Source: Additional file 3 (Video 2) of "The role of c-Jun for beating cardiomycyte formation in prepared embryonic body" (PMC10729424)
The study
The authors deleted the c-Jun gene in mouse embryonic stem cells with CRISPR-Cas9, grew knockout and wild-type cells as embryoid bodies (EBs, cell aggregates) in hanging drops, and asked what c-Jun does in early cardiac differentiation.

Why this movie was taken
It shows an EB made from c-Jun knockout cells; a companion movie shows a wild-type EB. EBs were started from 800 cells per 30 µL drop in differentiation medium with 20% serum and no added small-molecule inducers. The text cites the movie with its day 6 observations, the end of hanging drop culture, but the caption gives no day. It is a single transmitted-light view with no fluorescent marker described. The blue circle and cross are a fixed overlay, not part of the sample; the paper does not explain them. No clock or scale bar is printed, and the frame interval is not stated.

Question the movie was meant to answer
What does a c-Jun knockout EB look like, and does any part of it move by itself during the recording; if so, where and with what pattern in time?

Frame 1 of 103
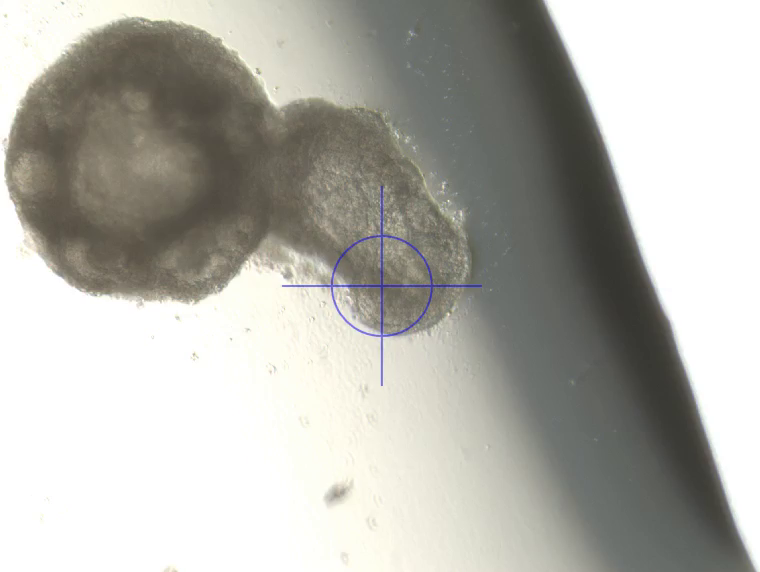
The c-Jun knockout stem cells have built one embryoid body with two joined lobes: a large round one and a smaller, bent one, linked by a broad neck of tissue. In transmitted light, thick, packed tissue looks dark and thin or fluid-filled regions look pale. The round lobe's dense wall around a pale centre, with smaller pale pockets near its rim, therefore suggests cavitation, while the paler, granular smaller lobe is probably thinner or partly hollow, with denser tissue at its tip. The lobes may come from two fused aggregates or from uneven outgrowth; one frame cannot tell. Loose cells or debris cling to the neck and outer edge, as is common when EBs shed cells.

In EBs generally, aggregated stem cells leave pluripotency and form derivatives of the three germ layers, and some mesoderm becomes cardiomyocytes. Once these assemble sarcomeres and cycle calcium spontaneously, gap junctions spread each excitation, so a patch twitches in rhythm and tugs on its neighbours. c-Jun, an AP-1 transcription factor, could promote or restrain this path, and its deletion tests which.

The tissue is intact and cohesive, so losing c-Jun has not prevented aggregation or growth. Whether any region contracts cannot be read from a still; brief, repeated, local displacement that returns to rest would be the evidence.

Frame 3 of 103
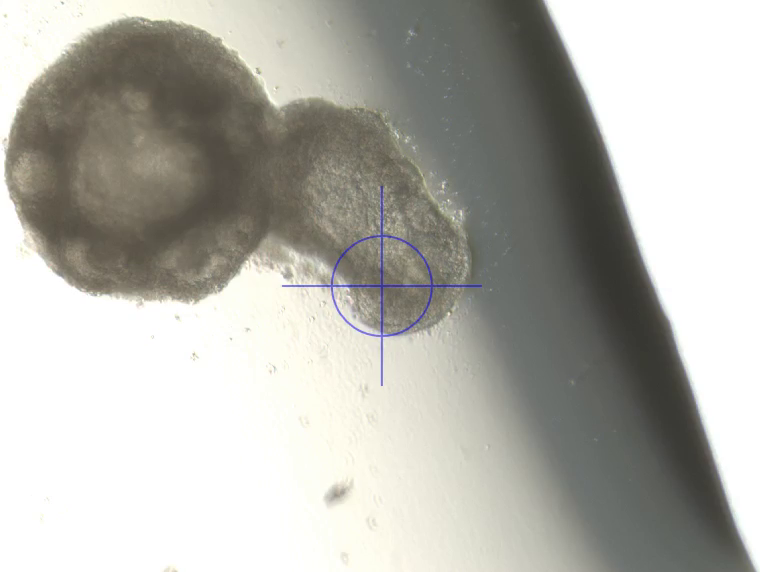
The smaller lobe is moving from within, and the likeliest reading is tissue recoiling from a contraction that came before the recording. Between the first and third frames the end of the tip slides a little away from the lobe's concave side, by less than half a percent of the lobe's length, while the flank of the tip on the concave side has hardly moved yet. The round lobe barely changes, so stage drift or a moving drop would not explain a shift confined to the smaller lobe.

If contractile cells had just shortened, falling calcium would let myosin release actin, and the stretched tissue would pull the tip back gradually. A group of cells starting to shorten, tugging the tip the other way, would look similar over so few frames. Growth and cell rearrangement are usually too slow to matter if these frames are closely spaced. The displacement is small, and a single one-way movement is not beating; a stop, followed by repeats at the same site, would support it. For now, c-Jun knockout cells have not been shown to contract.

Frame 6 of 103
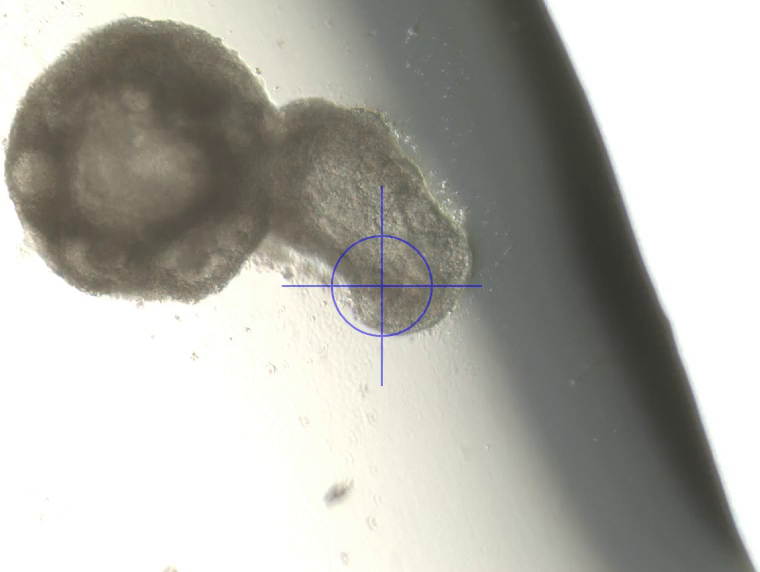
The smaller lobe keeps easing back and comes nearly to a stop by the sixth frame, which fits relaxation better than the start of a contraction. The end of the tip settles first, and the flank of the tip on the concave side follows between about the third and sixth frames, travelling a little under one percent of the lobe's length. The round lobe and neck show almost no matching movement, so the source lies in the smaller lobe and not in movement of the whole drop.

A movement that slows as it reaches its end point is what stretched tissue would show as contractile cells let go of it. The later return of the concave flank could mean that its cells relax later, or only that soft tissue follows passively; the movie cannot tell these apart. The creases along the convex side look slightly crisper as the lobe settles, so they should not be read as buckling under active shortening. No contraction stroke has been seen yet, so neither rhythm nor cardiomyocyte identity can be claimed for these c-Jun knockout cells.

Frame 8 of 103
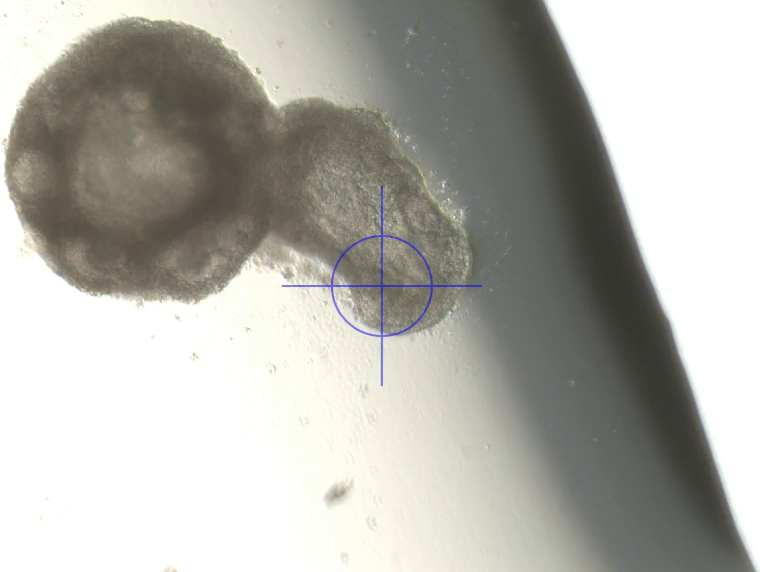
The smaller lobe is now nearly at rest. From the sixth to the eighth frame its tip, convex creases and pale body hold almost the same arrangement, and what little movement remains is much weaker than during the preceding return. The neck and round lobe also hold their positions.

A pause after a gradual return is what contractile tissue would show between beats, when calcium has been cleared from the cytoplasm and the muscle-like cells are slack, so the tissue's own elasticity sets its shape. The pause also argues against growth or steady cell migration, which would have carried on. Tissue that has simply finished settling would look the same, however, and without a frame interval a rest between beats cannot be told from inactive tissue. Contraction of these c-Jun knockout cells therefore remains unproven; a new stroke starting from this resting shape at the same site would be far more convincing.

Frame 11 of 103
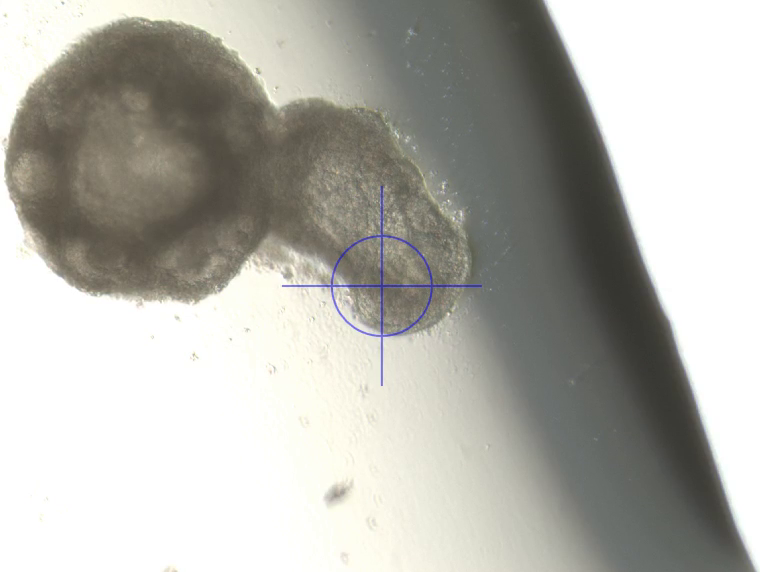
The smaller lobe contracts. From its resting shape it jumps in a single step between the ninth and tenth frames: the end of the tip swings toward the lobe's concave side, the convex wall slides toward the tip, and the pale tissue nearer the neck is pulled away from the round lobe. The flank of the tip on the concave side follows, rising toward the neck by just under one percent of the lobe's length by the eleventh frame. The round lobe stays almost still, so this is not movement of the drop.

Parts of one lobe moving in different directions at the same moment is what shortening from within would do, whereas drift would carry everything the same way. The tissue in the tip also passes slightly less light, as bunched tissue would. The abrupt stroke contrasts with the slow return seen in the opening frames, and human stem-cell cardiomyocytes likewise usually shorten faster than they relax (PMC3984432). The whole smaller lobe takes part, though passive tissue may be dragged by a smaller active group. One complete stroke cannot set a rhythm, and movement alone does not show that these c-Jun knockout cells are cardiomyocytes.

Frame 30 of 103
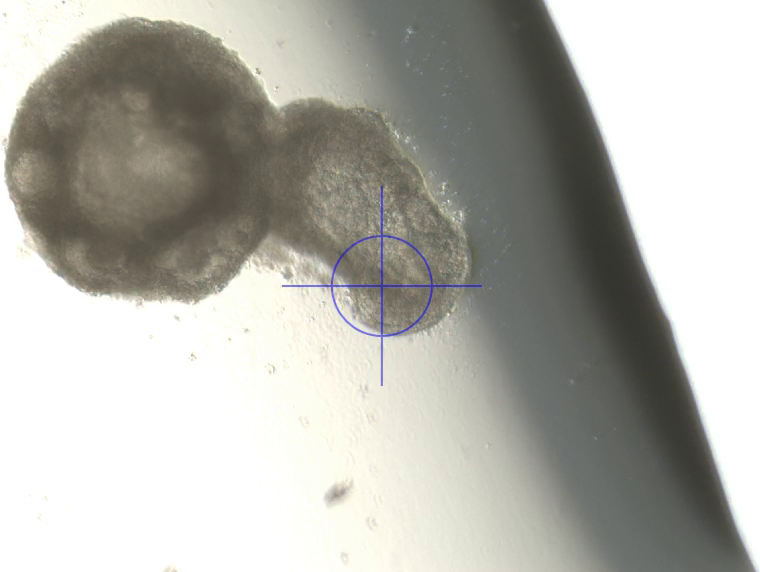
The smaller lobe beats. After relaxing from the contraction at frame 10 and resting until frame 18, it contracts again at frame 19, relaxes, rests to frame 28, and contracts once more at frame 29; frame 30 catches it near full shortening. Each stroke takes about one frame to start and about five or six to undo, and the tissue returns to the same resting shape, which growth or cell rearrangement would not do. The lobe at frame 30 resembles frame 11 because both fall in a contracted phase.

Starts nine and ten frames apart, with similar size and the same direction, are good evidence of spontaneous, fairly regular excitation. A group of cells that cycle calcium together, coupled by gap junctions, would shorten in this synchronous way; in EBs such cells are usually early cardiomyocytes, but sarcomeres and calcium are not visible here. The neck moves only faintly and the round lobe hardly at all, perhaps because excitation does not cross the neck or because the force is too small to move that thick tissue. Without a frame interval the beat rate cannot be given.

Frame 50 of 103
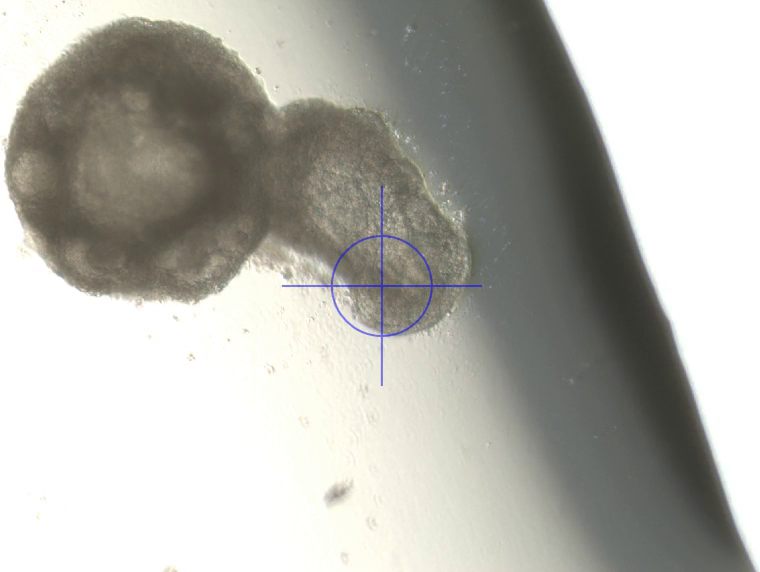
The smaller lobe keeps beating in place, with contractions starting at frames 39 and 49, and frame 50 again catches it contracted. Between them it relaxes until about frame 44 and rests to about frame 47. With the earlier strokes this gives starts nine or ten frames apart, so the rhythm is holding. The tip swings by the same amount each time and the lobe returns to the same resting shape, so the tissue has not remodelled.

Such constancy suggests that one pacemaking group sets the pace and that the cells around it follow every time, without dropped or extra beats. The flank of the tip on the concave side reaches its furthest point about two frames after the tip's end, which could be a slow spread of excitation or only soft tissue following through; a calcium signal would be needed to tell. The neck barely moves and the round lobe, with its pale centre and pockets, shows almost no movement at these times, so no recruitment of the round lobe is visible. Beating in these c-Jun knockout cells is now very likely, but its rate and the identity of the cells remain unresolved.

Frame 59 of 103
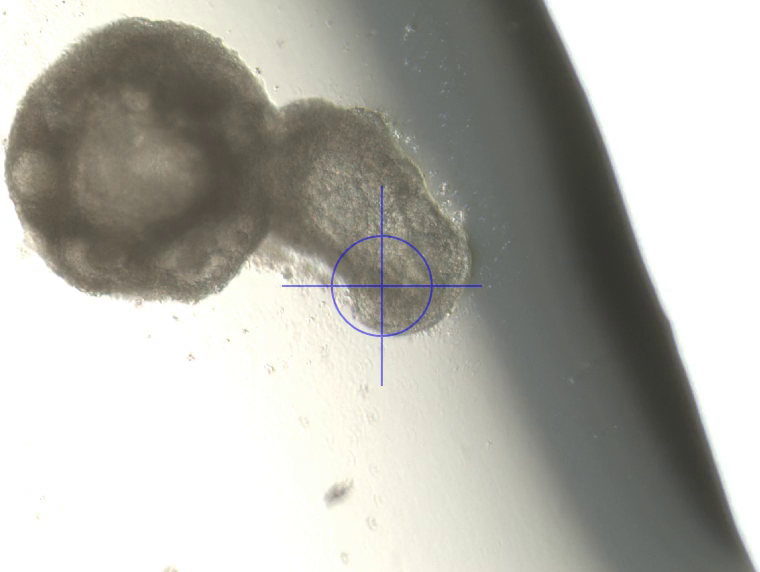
The smaller lobe completes one more cycle. It relaxes from the contraction of frame 49, is nearly at rest by about frame 54, stays there to frame 57, then contracts at frame 58, so that frame 59 is close to full shortening. This start comes nine frames after the last, in line with the earlier beats, so steady rhythm now fits better than intermittent twitching.

The stroke again carries the tip's end toward the concave side and pulls the convex wall toward the tip, with the same size as before. A growing stroke would suggest that more cells were being recruited, and a fading one fatigue or failing coupling; neither is seen. The neck moves only faintly, and the round lobe with its pale centre stays still, so whatever drives the smaller lobe has no visible effect beyond the neck. The return to the same resting shape shows that the wall recoils elastically and that the tissue is not being remodelled by each beat. Beating of these c-Jun knockout cells is well supported, but whether they are cardiomyocytes is not shown.

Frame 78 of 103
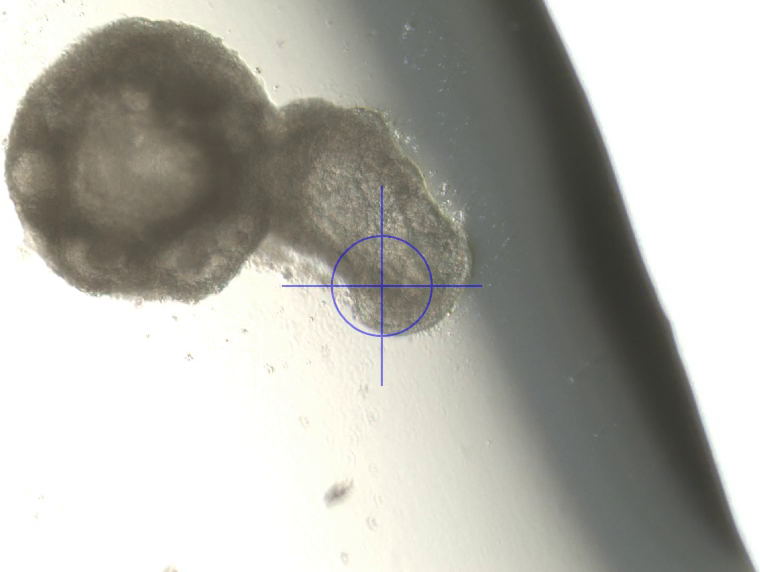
The smaller lobe continues to beat at the same pace and strength. It relaxes after frame 59, rests from about frame 62 to 67, contracts at frame 68, rests again from about frame 72 to 76, and contracts at frame 77, so frame 78 shows it shortened, as frame 59 did. The starts are ten and nine frames apart. The lobe is therefore in its contracted state at frame 78, and the settled look around frames 71 to 74 is the recovery and rest between beats.

A pace that varies by no more than about one frame suggests that excitation arises from a stable pacemaking group, and that the lobe's contractile cells are coupled well enough to follow each beat. The stroke shows no fatigue or strengthening, so the cells seem to clear and reload calcium fully in each cycle, though this is inferred from movement alone. The neck and round lobe stay nearly still, so the round lobe is not visibly recruited. Smooth muscle or other contractile cells cannot be excluded by movement, but such regular, brief twitches in an EB most often come from early cardiomyocytes.

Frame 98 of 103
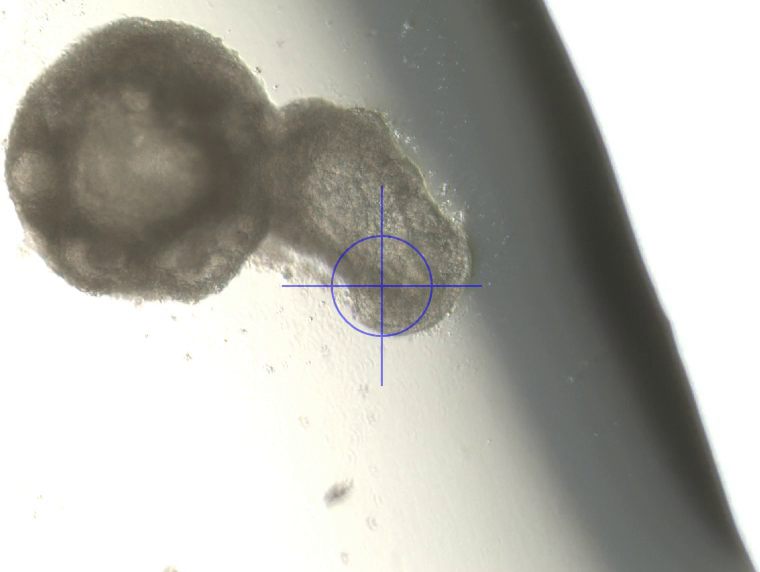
The smaller lobe beats twice more, with contractions starting at frames 87 and 97, and frame 98 catches it near full shortening. It relaxes after frame 78, rests from about frame 82 to 86, contracts, relaxes by about frame 92, and rests until frame 96. The starts are ten frames apart, so the rhythm holds, and the stroke is as large as in the earlier beats.

The frames that look settled, around 91 to 95, belong to the end of relaxation and the rest, while the brief movements at 87 to 88 and 97 to 98 are the contractions. Each stroke appears almost complete within one frame, whereas recovery takes about five, a shape expected when calcium rises quickly and is pumped away more slowly. The tip's end again leads and the flank on the concave side follows about two frames later.

The neck scarcely moves and the round lobe stays still, so the beating remains confined to the smaller lobe without visible spread. Losing c-Jun has therefore not abolished spontaneous beating in this embryoid body, but cardiomyocyte identity is untested and a rate needs the frame interval.

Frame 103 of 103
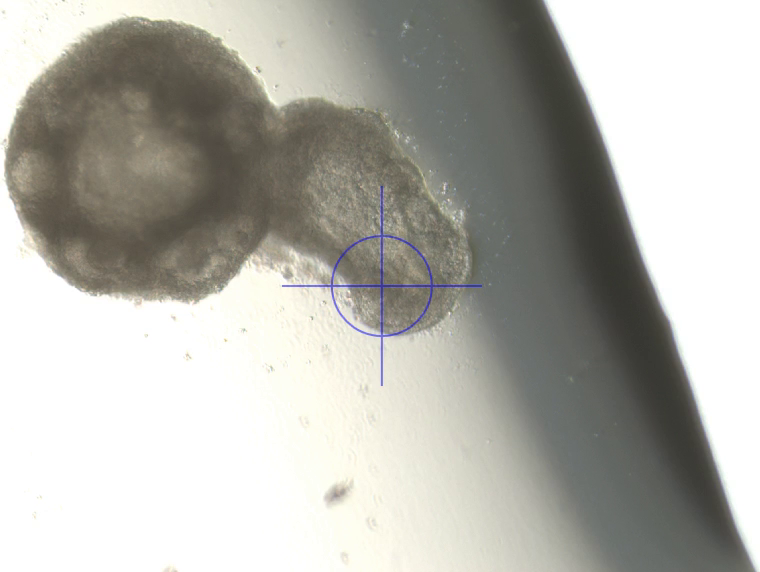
The smaller lobe relaxes and is back at its resting shape when the recording ends. From near full contraction at frame 98, the end of the tip swings back away from the concave side and reaches its resting position by frame 103. The flank of the tip on the concave side, which lags as before, goes on rising to about frame 99 and then returns from about frame 101. No new contraction starts, which fits the earlier spacing, since the next would be due only a few frames later.

The slow return is probably elastic recoil as calcium is removed and the contractile cells let go of the tissue. A slight change in image sharpness over the last three frames affects the round lobe as well and is not tissue movement.

This c-Jun knockout embryoid body therefore has one beating region, the smaller lobe, which repeats the same stroke every nine or ten frames without visible spread to the round lobe. Whether its cells are cardiomyocytes, and whether losing c-Jun helps or hinders them, needs markers and a comparison with many wild-type embryoid bodies.

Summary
The c-Jun knockout cells held together as one embryoid body with two joined lobes, a thick-walled round one with a pale centre and a smaller bent one. The smaller lobe beat throughout the recording. Ten contractions started, at frames 10, 19, 29, 39, 49, 58, 68, 77, 87 and 97, and the movie opened during the recovery from an eleventh. In each, the tip's end jumped toward the lobe's concave side within about a frame, the convex wall slid toward the tip, and the tissue nearer the neck was pulled away from the round lobe. The lobe then recovered over about five or six frames and rested. Frames 1, 11, 30, 50, 59, 78 and 98 fall in contracted or still recovering phases, and frames 8 and 103 at or near rest. The tip moved by less than one percent of the lobe's length, with no clear growth or fading of the stroke and no lasting remodelling. Cells that shorten together and then recoil explain this best. In other EBs such twitching usually comes from cardiomyocytes with spontaneous calcium cycling and sarcomeres, but neither is visible here.

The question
The knockout EB is cohesive and two-lobed, and part of it moves by itself: the smaller lobe, most strongly at its tip. The pattern is a regular beat, starting every nine or ten frames (mean 9.7), with a fast stroke, a slower return and a pause. The neck moves only faintly and the round lobe hardly at all, and parts of the smaller lobe move in different directions at once, so drop movement or a focus change does not explain it. The wild-type companion movie shows a compact round EB with no such internal rhythm; late in that movie the whole EB only shakes irregularly together with loose particles. A second knockout EB, and one mixing nine parts knockout with one part wild-type cells, also move rhythmically. These few EBs fit the idea that losing c-Jun permits or favours early beating, but cannot prove it. Beat rate and cell identity cannot be judged without the frame interval and markers.

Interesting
First, beating fades out at the neck. The round lobe may lack contractile cells, be electrically uncoupled, or be too heavy to move. I am fairly sure of the confinement but not its cause; calcium imaging across both lobes, with connexin 43 staining, would separate these.

Second, the cycle hardly varies over ten starts, which suggests one stable pacemaker or a well-coupled group, and the concave flank of the tip reaches its furthest point about two frames after the tip's end. That lag could be a spreading excitation or passive follow-through. Timed high-speed recording with calcium imaging, plus blocking HCN channels or calcium release from internal stores, would test what sets the pace and whether a wave crosses the lobe.

Third, in human embryonic stem cells, c-JUN knockout raised the share of troponin T-positive cells from about 74 to 95 percent (PMC10442936), so c-Jun may also hold back cardiac fate in mouse cells. This is a guess from one movie. Counting beating EBs of both genotypes over several days, and staining sections for troponin T and α-actinin, would test it and show whether cardiac cells occupy only the active lobe.

